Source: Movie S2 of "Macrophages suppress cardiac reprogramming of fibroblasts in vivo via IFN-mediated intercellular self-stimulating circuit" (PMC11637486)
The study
The authors take cardiac fibroblasts from the infarcted area of adult mouse hearts, 6 days after surgically induced myocardial infarction. They infect them with lentiviruses carrying doxycycline-inducible Mef2c, Gata4 and Tbx5 (MGT), factors meant to turn fibroblasts into cardiomyocyte-like cells, and test whether interferon signalling affects this conversion.

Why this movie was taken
It is part of the functional check of cultures after 4 weeks of induction in a dish. The cells received MGT plus a short hairpin RNA against an interferon receptor gene, Ifnar1 or Ifnar2. The text cites Movies S1 and S2 together for these two knockdowns; by order this one is probably Ifnar2, but the file does not say. It is a single brightfield view with no fluorescent marker, so brightness and colour report only cell shape and optical effects. Scale bar 50 µm. No clock is printed, and the frame interval and playback speed are not given.

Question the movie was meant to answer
Do any cells in the culture show movement of their own, and if so, where and with what pattern in time?

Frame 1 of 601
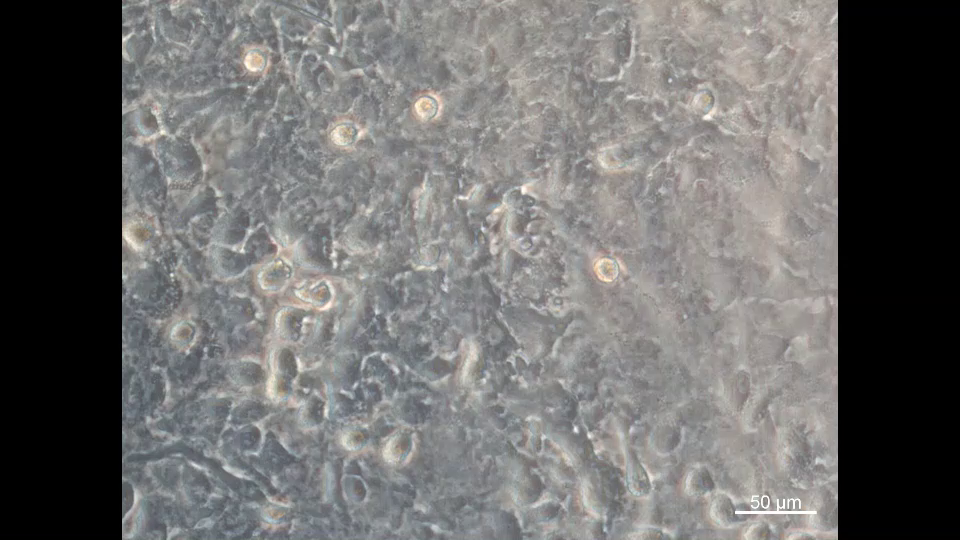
This culture began as fibroblasts from a mouse heart scar, cells that normally make and remodel matrix and have no rhythmic beat. Mef2c, Gata4 and Tbx5 are meant to switch on cardiac genes in them, but conversion is usually partial and only a minority of cells go far. To beat on its own, a cell must fire spontaneously, cycle calcium through its sarcoplasmic reticulum and shorten assembled sarcomeres; gap junctions could then spread the beat to neighbours. IFNAR1 and IFNAR2 form the type I interferon receptor, which acts through JAK1/TYK2 and STAT1/STAT2 to drive antiviral genes. Infarct injury or the lentivirus itself could plausibly engage it, so knocking down one subunit tests whether this signalling holds conversion back.

After four weeks the cells form a crowded, probably multilayered sheet, with flat cells whose borders are hard to follow. Rounded, refractile cells about 15 µm across sit on it, perhaps loosely attached, dying or dividing, and a club-shaped cell extends a tapering process in the lower part of the close-up. No striations are resolved, and shape alone cannot identify a converted cell. A still frame cannot show beating; the test is whether a cell shortens and relaxes repeatedly while distant neighbours stay still.

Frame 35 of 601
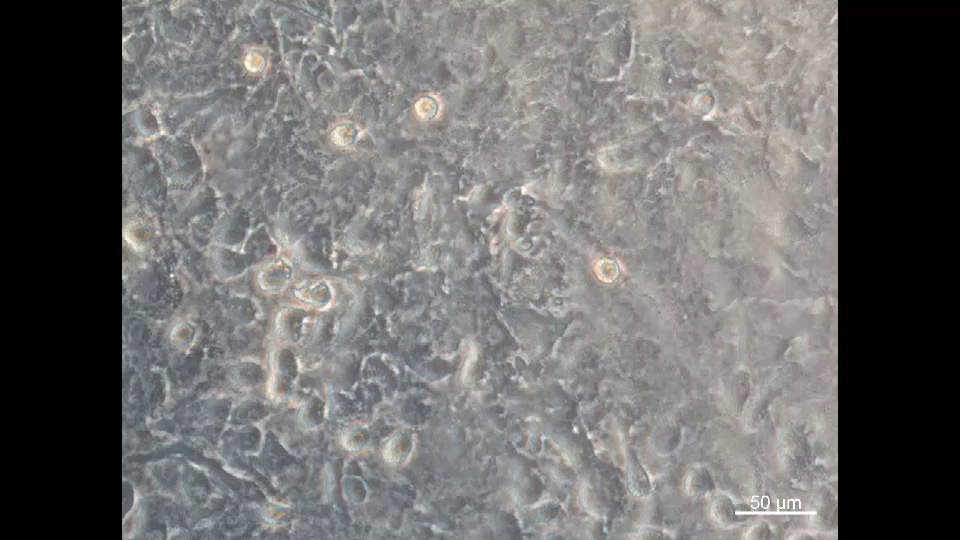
Separate patches of flat cells already twitch in this interval. The elongated strip that runs from the tip of the central lobed cluster past a pale oval cell shifts near frame 15. A flat cell beside the rounded end of the club-shaped cell draws inward by up to about 1 µm near frame 23, and the flat bridge at the cluster's tip moves near frame 29. Each returns within a few frames. The lobed cluster, the granular patch beneath it and the refractile rounded cells hold their places, so neither drift nor medium flow is carrying the cells.

A quick inward pull followed by relaxation is what a converted cell would do if calcium release briefly engaged its sarcomeres, though brightfield reports only the shape change. Slow fibroblast actomyosin would be expected to pull for longer. One twitch per patch is not yet a rhythm, so the test now is repetition at the same sites. The frame interval is unknown, so speed cannot be put in seconds.

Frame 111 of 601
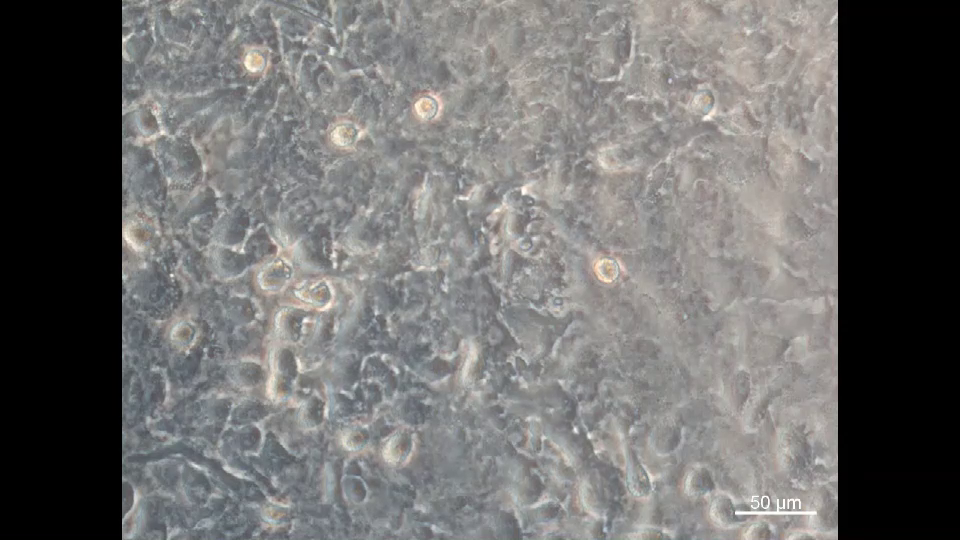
The twitches repeat at the same sites, so these cells are beating. The broad flat sheet on the cluster's flank, on the side away from the refractile rounded cell, shortens near frames 41, 61 and 73. The flat cell beside the club-shaped cell does so near 47, 71 and 99, the elongated strip near 45 and 83, and the bridge at the cluster's tip near 51 and 111. Shifts reach roughly half to one micrometre and relax within a few frames. The lobed cluster itself, the granular patch and the rounded cells do not beat with them.

The patches mostly move at different moments. That fits several small groups of converted cells, each firing on its own, separated by fibroblasts that conduct poorly or by gaps in coupling. In other work a subset of MGT-treated fibroblasts also beat after four weeks (PMC5578192). A residual heart muscle cell carried over from the infarct is another possible source, and brightfield cannot tell them apart.

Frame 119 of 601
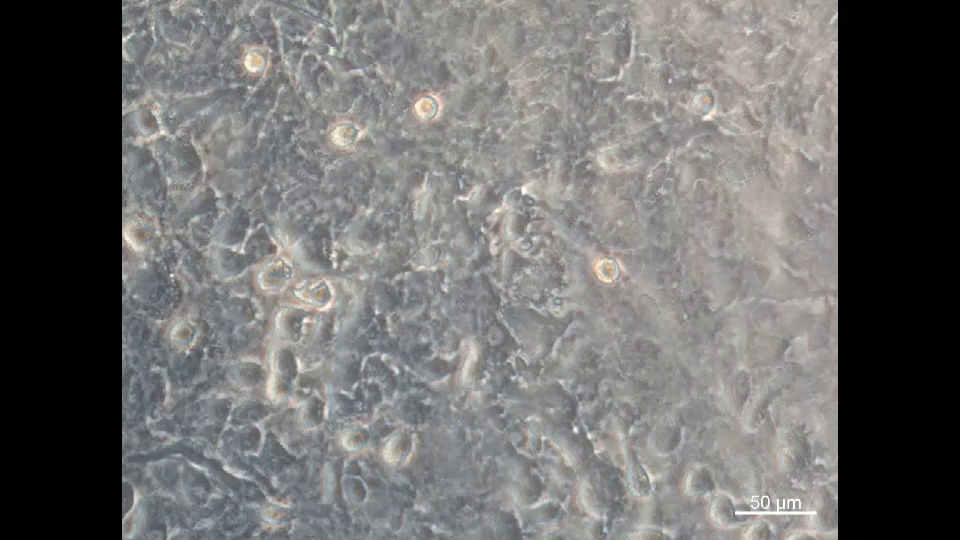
The bridge of flat cells at the cluster's tip relaxes from a twitch. It is displaced at frame 111 and back near its resting place by frame 113, then begins a smaller shift near 117 that it still holds at 119. The other beating patches show only weak movement, and the flank sheet and the flat cell beside the club-shaped cell make no full beat here. The lobes, the small round body on the cluster's flank and the granular patch keep their spacing.

Recovery within a few frames fits sarcomeres letting go as calcium is pumped back into the sarcoplasmic reticulum, while stretched matrix and neighbours restore the cell's length. The quiet of the other patches while the bridge moves supports local firing over one wave crossing the whole sheet. An interval this short lies well within a pause between beats, so the near-stillness of the flank sheet does not mean it has stopped.

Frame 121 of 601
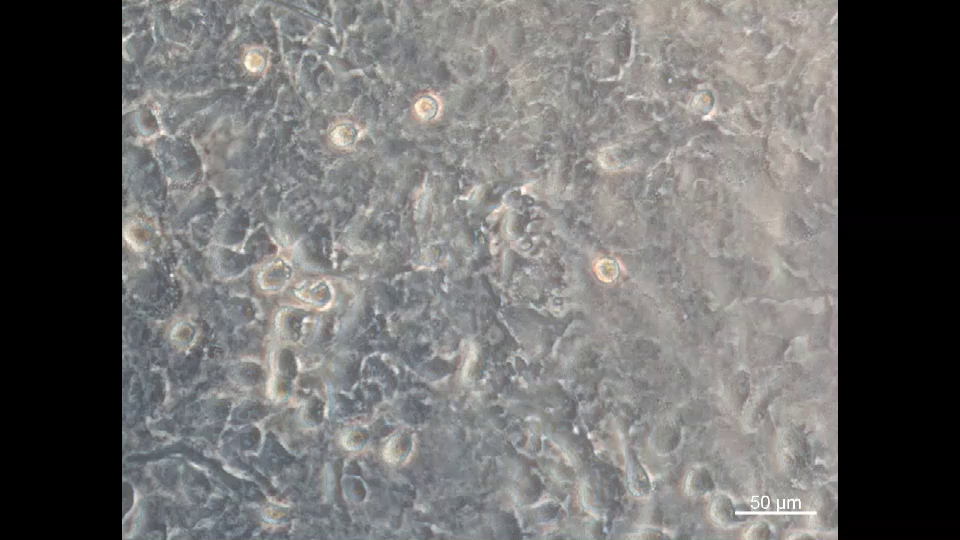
The flat bridge at the cluster's tip holds a small local displacement of about 0.3 µm, while distant cells stay in register. The shift lies in the flat cells along the cluster's edge, and the lobes themselves are not clearly rearranged. The small round body on the flank loses its crisp rim, but fine texture is redrawn across the whole sheet at this frame, as it is every 30 frames by video compression, so that rim change says nothing about contraction.

The bridge could be shortening weakly itself, or it could be pulled by neighbours to which it adheres. The lobed cluster probably rests on or beside beating cells and is tugged slightly at its edge. The flank sheet has not yet moved clearly in this step, so it cannot be the cause of the pull so far.

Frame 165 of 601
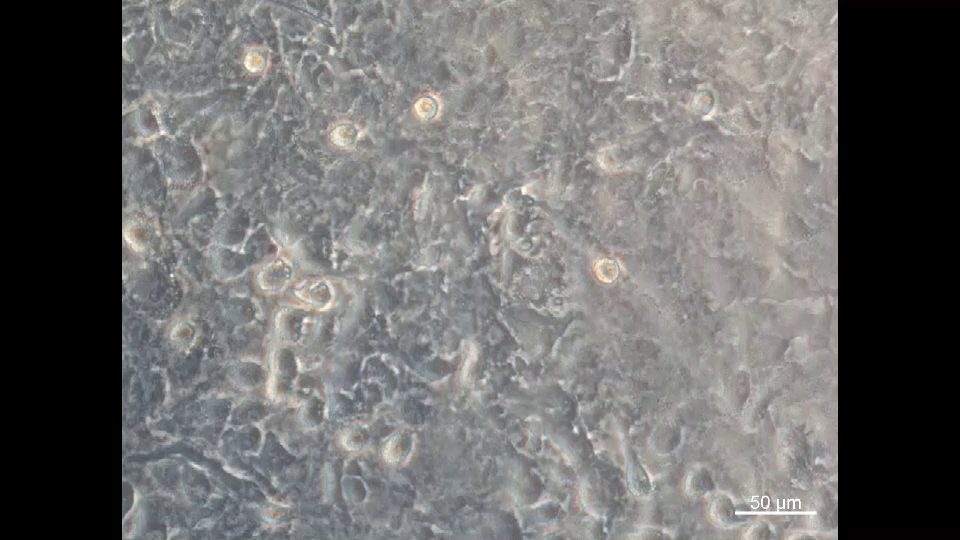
The flank sheet makes a full beat, shortening at frames 123 to 125 and relaxing by 127. Its cells move inward by roughly half to one micrometre, and the elongated strip and the flat cell beside the club-shaped cell move at nearly the same moment. The patches then part company: the flat area between granular patch and club-shaped cell moves near 131, the strip near 139, the flat cell beside the club near 141, and the flank sheet with its neighbouring bridge near 151.

The near-coincidence at 125 could reflect electrical coupling, but the later beats do not keep that order, so chance is as good an explanation. The flank sheet and bridge touch each other, and their joint beat at 151 fits either gap-junction spread or simple mechanical pulling. Repeated quick shortening and return is hard to explain by a bleb or a rocking loose body, because the movement converges within flat, attached cells.

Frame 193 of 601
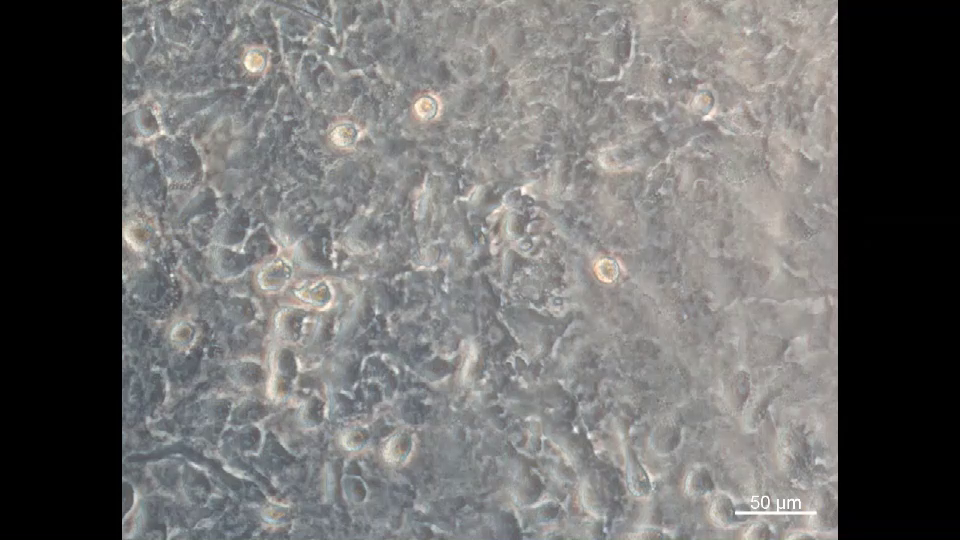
Several patches beat, each in its own time. The elongated strip shortens along its length near frames 169 to 171, by about 1 µm, while the flank sheet is still. The flank sheet and the flat cell beside the club-shaped cell follow near 175, and the flat area between granular patch and club moves near 185. By 193 the flank sheet is starting to shorten again. The lobed cluster, its small round body and the refractile rounded cell do not beat.

The strip moves along its own axis, as expected if its sarcomeres lie lengthwise, although no striations are resolved. A strong beat in the strip that leaves the flank sheet unmoved argues that force and excitation do not pass freely between them. In other work fibroblasts can couple electrically to heart muscle cells (PMC10538996), so intervening fibroblasts might delay or drain the signal, but nothing here measures that.

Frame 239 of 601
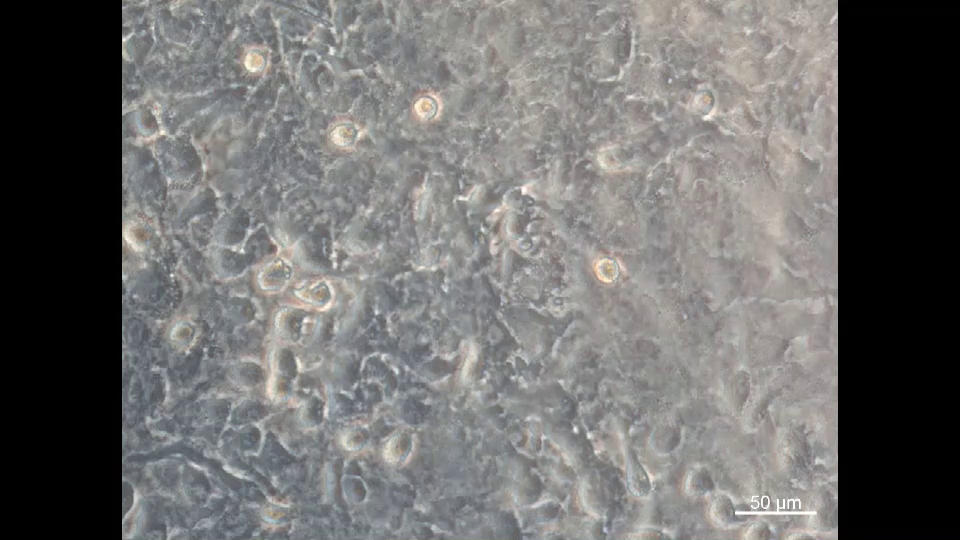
The beating goes on without a steady beat-to-beat interval. The flank sheet shortens near frames 195, 211 and 233, its bridge near 199 and 227, and the elongated strip near 209 and 223. The flat cell beside the club-shaped cell twitches near 205 and strongly near 233, when its surface draws about 1 µm toward the club's rounded end while the club-shaped cell stays almost still. At 195 the edge of the lobed cluster is tugged, but the lobes do not beat on their own.

This separates the beating cell from its more eye-catching neighbour: the club shape is probably not the contractile one. Gaps of 16 and 22 frames in the flank sheet could come from an immature, unstable pacemaker. They could also come from sparse sampling, since a contraction occupies only about four frames and its peak can be missed or blunted.

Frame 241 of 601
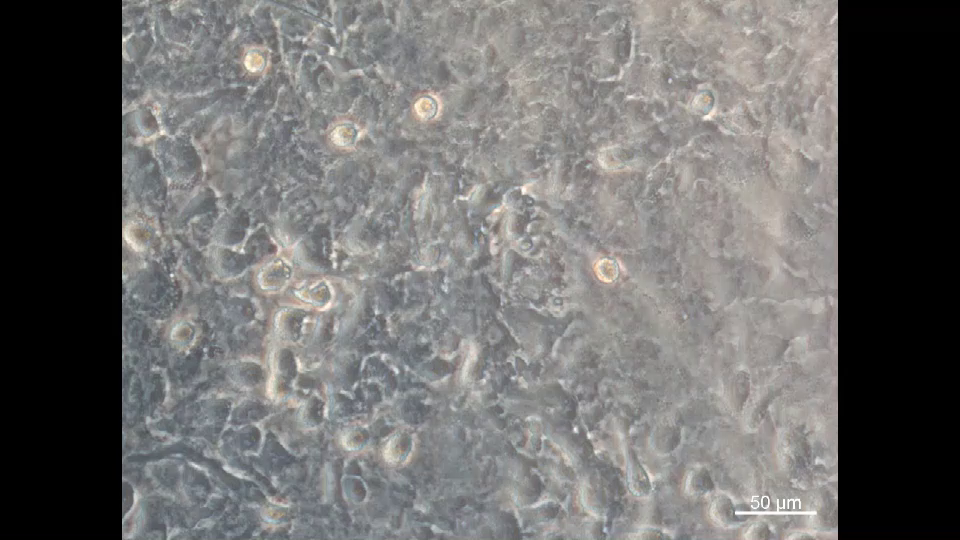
No patch starts a new beat in this step. The flank sheet and the bridge are settling back from a movement that is still visible just before it, and the elongated strip stays slightly displaced. Fine texture changes across the whole sheet at once, including over distant cells whose borders do not move. That is the video's regular redraw, which comes every 30 frames, and it is separate from the beats.

The two can be told apart because a redraw alters shading everywhere and shifts nothing, while a beat moves borders toward a point in one group of cells and then lets them go. The beats in the flank sheet fall at many moments between redraws, so compression does not set their timing. The lobed cluster and its small round body remain passive here.

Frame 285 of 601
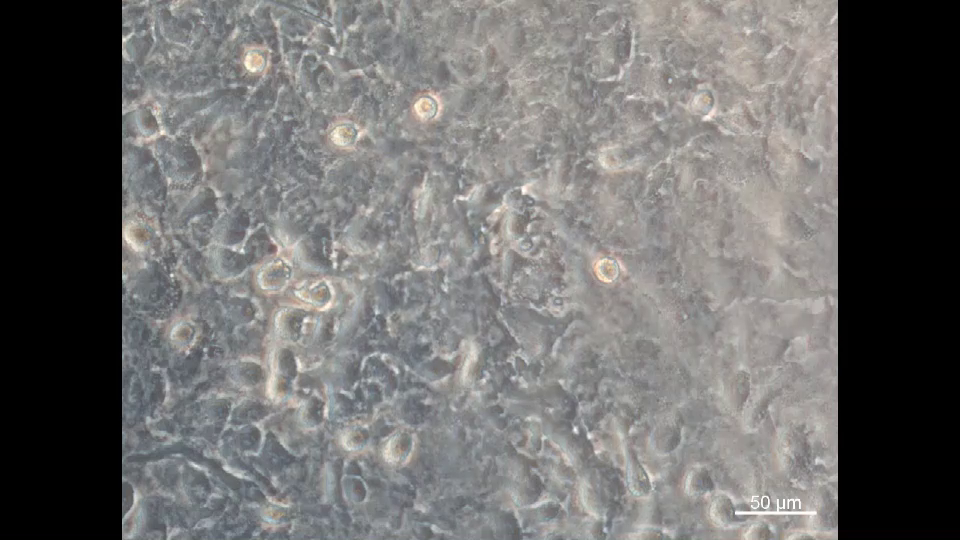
The strip and the bridge keep beating while the flank sheet pauses. The elongated strip moves near frames 247, 259 and 285, the last by about 1 µm, and the bridge near 251 and 279. The flank sheet and the flat cell beside the club-shaped cell make their clear beats near 271. The lobed cluster, granular patch and refractile rounded cell hold still.

The flank sheet's gap of nearly 40 frames since its last clear beat is longer than its earlier ones. A spontaneously firing cell can skip beats if its pacemaker current is weak or if passive neighbours draw current from it, but a weak beat falling between sampled moments would look the same. Because the strip goes on while the sheet pauses, the pause is not a change in the whole culture, such as a shift in temperature or medium.

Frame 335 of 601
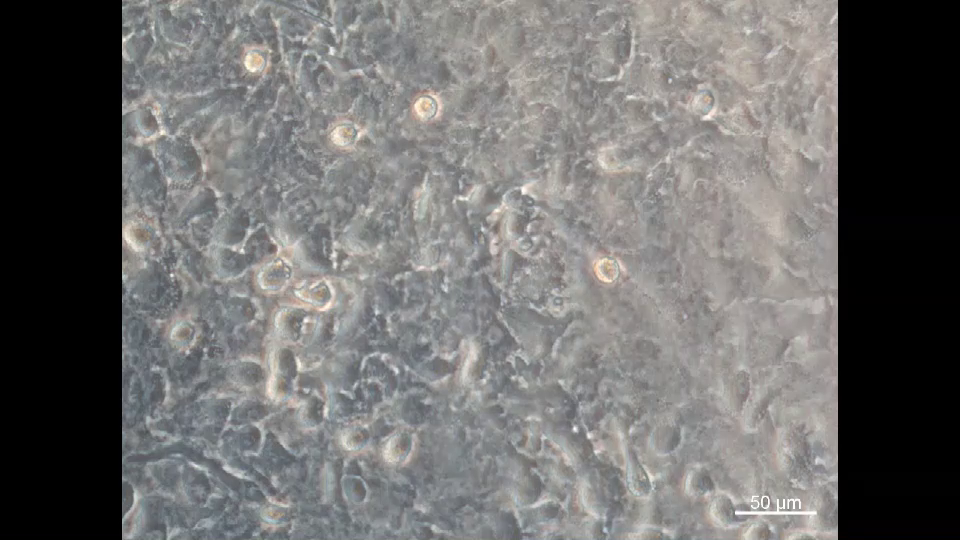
The flank sheet resumes, and one beat is unusually widespread. It shortens near frame 287, moves more weakly near 297 and 303, and makes its largest pull near 319. At 319 the bridge and the elongated strip move with it, and the flat cell beside the club-shaped cell follows by about 321. That last cell also contracts strongly near 287. The refractile rounded cell and the lobed cluster keep their places even during the broad beat.

A shared beat could mean that excitation briefly spread across gap junctions between neighbouring converted cells. Independent cells that beat often will also coincide now and then, and most beats in this stretch are not shared. The cells therefore look weakly coupled at most. The rounded cell next to this moving ground does not rock, so it is probably attached to cells outside the beating area.

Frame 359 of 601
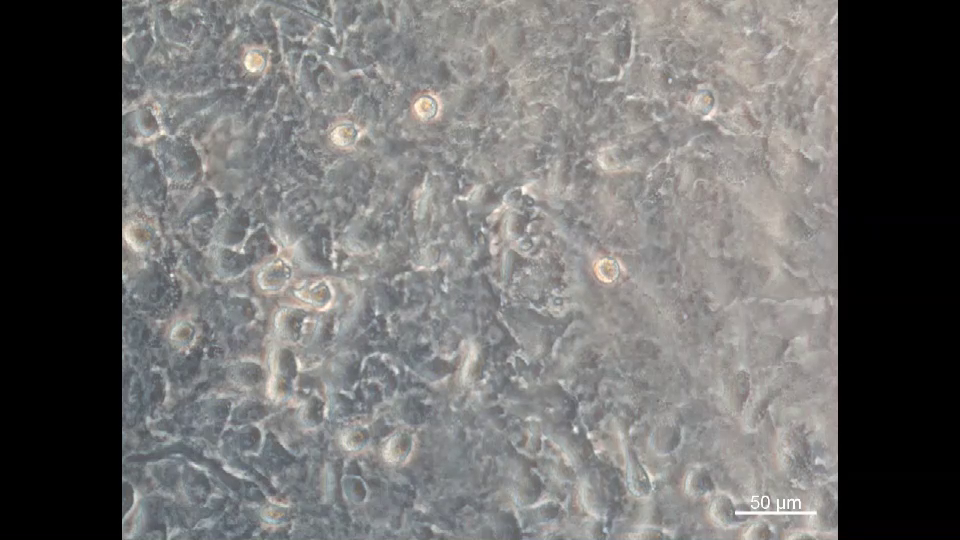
The flank sheet, bridge and elongated strip beat together near frame 339. The cells of the bridge and strip slide toward a common point at the bridge, so the pull runs through all three. The sheet and bridge shorten again near 353 to 355, and the edge of the lobed cluster is dragged slightly near 351. The flat cell beside the club-shaped cell moves separately, near 347.

The convergence point at 339 lies in a different place from the sheet's earlier beats. This suggests that more than one contractile cell lies in this band, and that neighbours are sometimes pulled and sometimes pulling. Adhesion alone can transmit such tugs, so shared movement does not prove electrical coupling. A calcium indicator would show whether the strip fires or is merely stretched.

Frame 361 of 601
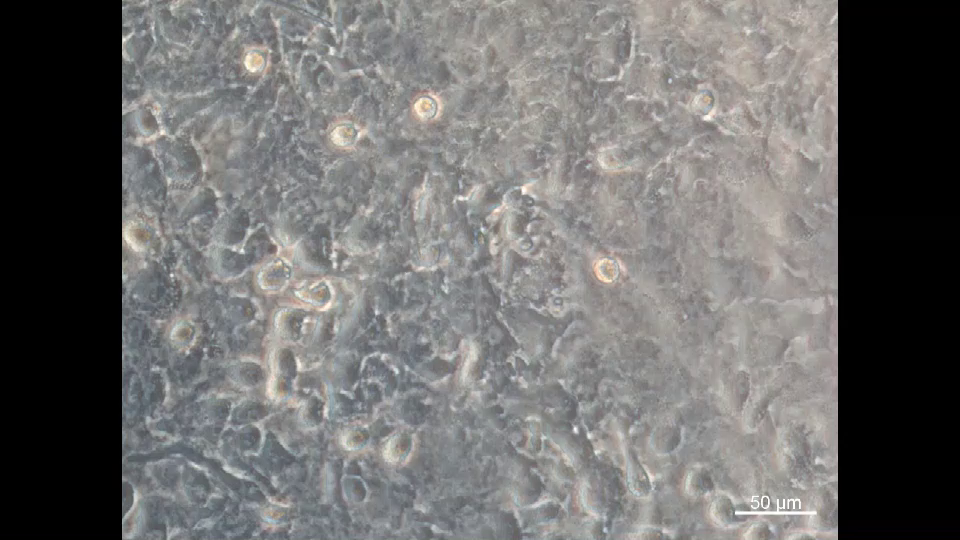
The elongated strip stays shortened through this step, and the bridge shifts a little further, by a few tenths of a micrometre. The flank sheet begins to move but has not reached a clear beat. Distant cells change in fine texture as the video is redrawn, yet their borders do not shift, so the local displacement is not explained by compression.

A step this short catches only part of a beat, with no relaxation yet to confirm it. It does fit the pattern already seen, in which the strip and the sheet need not be in the same phase. The lobed cluster, the granular patch and the refractile rounded cell remain passive.

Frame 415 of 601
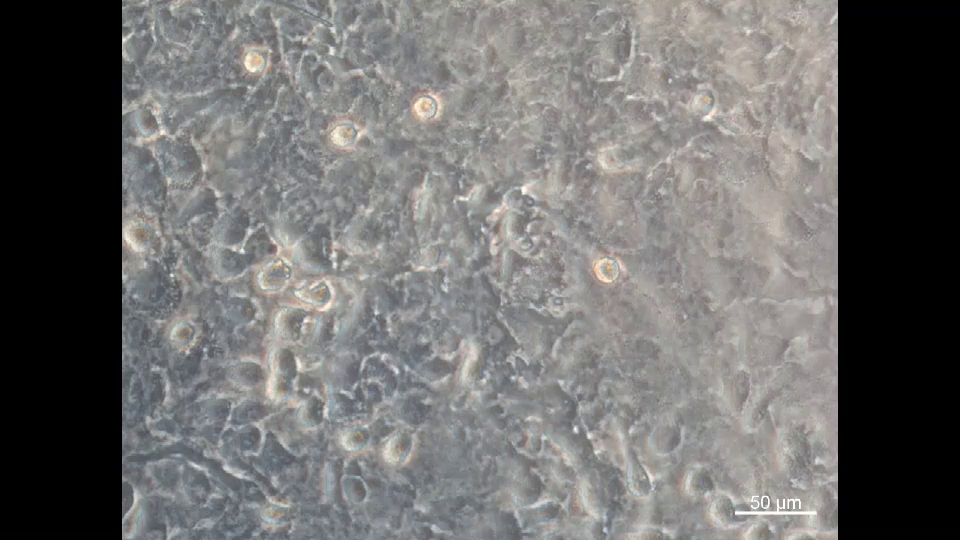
Beating continues in every active patch. The flank sheet shortens near frames 365, 381 and 397, roughly 16 frames apart, which is its most regular run so far. The bridge moves near 383, 391, 399 and 411, the elongated strip near 375, 399 and 415, and the flat cell beside the club-shaped cell near 375 and 393. The flat area between the granular patch and the club-shaped cell makes one of its larger movements near 415. Cells outside these patches stay in register.

A run of evenly spaced beats is what a stable pacemaker would give, but three beats are few, and the sheet's earlier intervals varied widely. The patches keep different times, so no single pacemaker drives them all. In other work organised sarcomeres and calcium handling are both needed for spontaneous contraction (PMC6800441), so these cells have probably gained both, though neither is seen here.

